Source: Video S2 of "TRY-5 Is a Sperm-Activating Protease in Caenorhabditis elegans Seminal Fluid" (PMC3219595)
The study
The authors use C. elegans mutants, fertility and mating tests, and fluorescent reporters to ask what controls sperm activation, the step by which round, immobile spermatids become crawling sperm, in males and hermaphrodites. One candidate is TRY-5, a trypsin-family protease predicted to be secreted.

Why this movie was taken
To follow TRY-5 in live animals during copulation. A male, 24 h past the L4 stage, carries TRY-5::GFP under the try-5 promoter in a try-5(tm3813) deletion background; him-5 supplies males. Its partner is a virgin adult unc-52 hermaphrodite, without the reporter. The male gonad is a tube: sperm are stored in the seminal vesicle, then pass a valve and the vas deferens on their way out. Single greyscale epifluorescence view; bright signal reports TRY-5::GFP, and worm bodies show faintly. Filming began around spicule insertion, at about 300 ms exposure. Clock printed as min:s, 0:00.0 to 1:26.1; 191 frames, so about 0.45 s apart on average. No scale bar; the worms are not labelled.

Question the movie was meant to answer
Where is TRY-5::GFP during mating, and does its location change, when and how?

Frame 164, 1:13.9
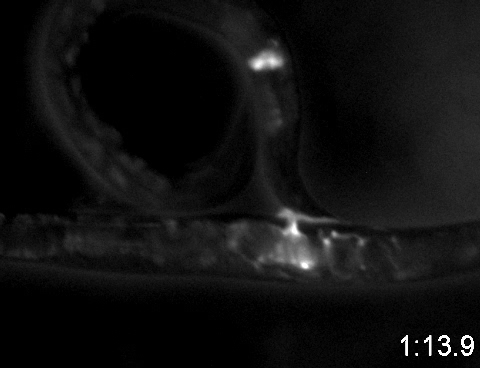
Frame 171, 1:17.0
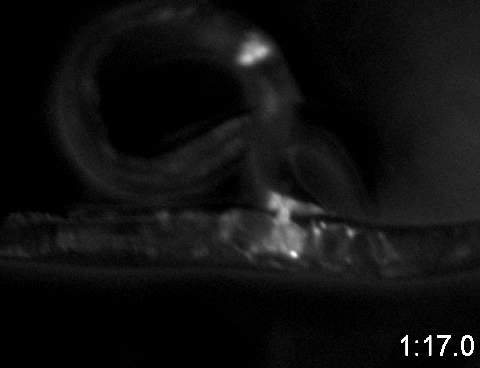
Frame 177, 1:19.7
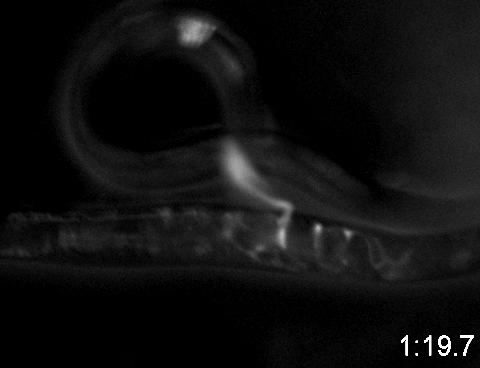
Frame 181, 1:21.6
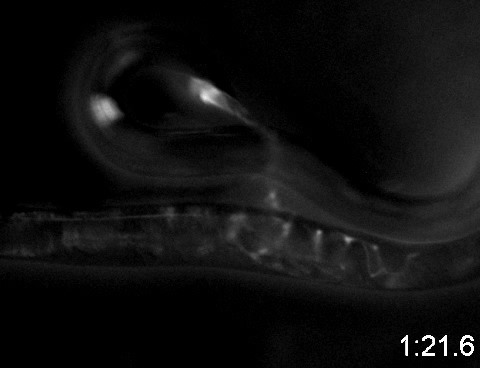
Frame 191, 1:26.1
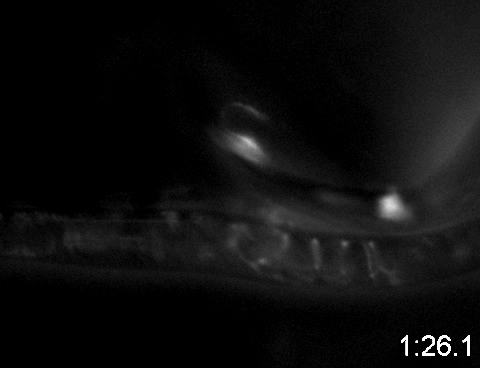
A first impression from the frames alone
Much of the transferred TRY-5 pool flows back out, starting before the male visibly detaches. Seen: from about 1:14.3 a bright mass builds at the male's tail while the pool inside the vulva dims. By 1:19.7 the pool is a short line, and an elongated bolus at his tail trails a thread through the vulva. The reciprocal change argues against bleaching. Inference: the bulk exposure of sperm to TRY-5 in this mating lasted only about 40 s (0:38 to 1:18), so activation may have to start within that window or rely on retained TRY-5. Suction by the lifting tail, uterine pressure, or failed sealing without a mating plug could drive it.

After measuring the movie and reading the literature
Transferred seminal TRY-5 flows back out at uncoupling
In the one filmed worm mating, most of the bright protease pool that the male had just put behind the vulva drained back out within about six seconds as he uncoupled and left as a blob on his tail, while a faint remainder stayed in the uterus.

Limits first: this is one mating. The only other movie shows isolated sperm, so nothing here can be counted twice. Sperm are not labelled, spicules are not resolved, and vulval muscle and sperm activation were not assayed.

A C. elegans male delivers TRY-5, a protease that activates sperm, with his seminal fluid. The first reader noticed that much of the delivered pool seems to come back out. In this mating it does. From about 1:14 a bright mass swells between the male tail and the vulva while the pool inside narrows. By 1:19.7 a line of signal runs through the vulva into a bolus at the tail; the thread then parts and the bolus leaves with him.

The strongest evidence is conservation. With one threshold for all regions, bright signal in the pool falls from 99,000 to 42,000 between frames 163 and 176, while that outside rises from 11,000 to 72,000. The total stays at 121-128,000, and two other thresholds agree. Bleaching cannot do that, and the uterus on either side does not gain. A probe along the male duct catches the earlier, real ejaculation but sees no such bolus now.

Some measurements are less kind. After frame 176 the total halves, as the bolus moves and defocuses, so the last 40% of the loss is seen leaving but is not accounted for. The male's valve store falls by roughly a tenth, and mean duct signal rises a little under an overlapping body loop, so a small fresh contribution is possible. Bright signal in the right-hand uterus halves too, so retention there is partial. The pool finally loses about 96% of its bright excess.

The cause is inferred. The steps follow the male's tail, which suits passive reflux at uncoupling, but squeezing by the hermaphrodite is a serious rival. The claim that exposure lasted only about 40 s describes the bulk pool; faint signal remains to the end, and whether it suffices is unknown.

Figure 6 stops at 1:14.8, as outflow begins, and colours fluid outside the vulva without comment; Figures 5 and 7 do not bear on it. The passages read say that signal stayed near the vulva for several minutes, so this mating may not be typical of the authors' set.

Loss of ejaculate is already known here: the nearest opened paper cites ejection and spillage of sperm, and another says leakage has been shown in C. elegans. What is new is small: a seconds-scale, conserved view of a named seminal protease leaving.

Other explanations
1. Bleaching or display fading. Test run: pool plus outside total is flat over f162-176 while the pool more than halves. About 1%.

2. Pool moved along the uterus or out of focus. Test run: flanks do not gain (right 12k to 8k, left 0-1k, f163-176); detail stays sharp. About 2% as the main cause up to f176. After f176 the balance does not close, so some unseen displacement then is not excluded, though the thread is seen leaving.

3. Tail bolus is fresh release down the male duct. Test run with a positive control: the duct probe catches real transit at f76-86 (99th percentile 57 to about 230) and reads 34-45 at f160-176. Conserved total also argues against an added source. Against my reading: valve falls by about 7% on the disc measure (17% on the component measure) and duct mean rises 2 to 14, while a body loop overlaps and the tail curls. About 3% as the main source; a small contribution is possible.

4. Active ejection by the hermaphrodite. For: C. elegans hermaphrodites are reported to eject male sperm (cited in PMC3096603). Against: timing follows the male tail and no body contraction was noticed by eye; vulval muscle was not measured. About 35%; a mixture with passive reflux is possible.

5. The old external streak merely re-shaped. It holds 11k of excess at f163 against 72k outside at f176, so it cannot supply the gain.

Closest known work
Nearest opened: PMC3096603 (C. elegans male fertilization success). It says about a third of sperm may be lost by spillage, passive loss or active extrusion, and that hermaphrodites eject male sperm post-mating, citing Kleemann & Basolo 2007 and Barker 1994. Same: ejaculate loss after mating in this species. Differs: sperm rather than a seminal protein, no seconds-scale imaging. What is left as new: a time-resolved, signal-conserving view of a named seminal protease leaving at uncoupling, in one mating.

PMC2987753 (opened; C. remanei plugs): leakage not seen in unplugged C. remanei but 'has been shown in C. elegans', citing Kleemann & Basolo 2007. The two original studies are not open and were not read.

PMC4103683 (opened): males without spicule-tip sensory cells spill ejaculate on the lawn; failed delivery, not return.

PMC1564418 (opened): spicule retraction ends transfer about 90 s after insertion; no leakage found by keyword.

PMC3219610 (opened): forward transfer only.

PMC12669617 (opened): seminal SFP-1 in uterus, later intestine; no outflow found by keyword.

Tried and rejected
Tested and rejected as main causes: bleaching, defocus, duplicate frames, saturation, redistribution in the uterus, late duct release.

The first balance, from connected components, mixed regions and closed only within about twofold; a single-threshold balance replaced it and holds up to f176 but not after. The claim that the flanking uterus simply retained its signal was dropped: its bright excess halves or more by f183. Pool values after f186 were discarded because the valve crosses the window. The slow fall from f96 to f160 was not read as leakage, since spreading, bleaching and clipping are mixed in.

Keyword searches for ejection gave no match in PMC2483263, PMC3789810 and PMC4055231; PMC12843523 only cites Kleemann & Basolo; PMC2597896 is not available.

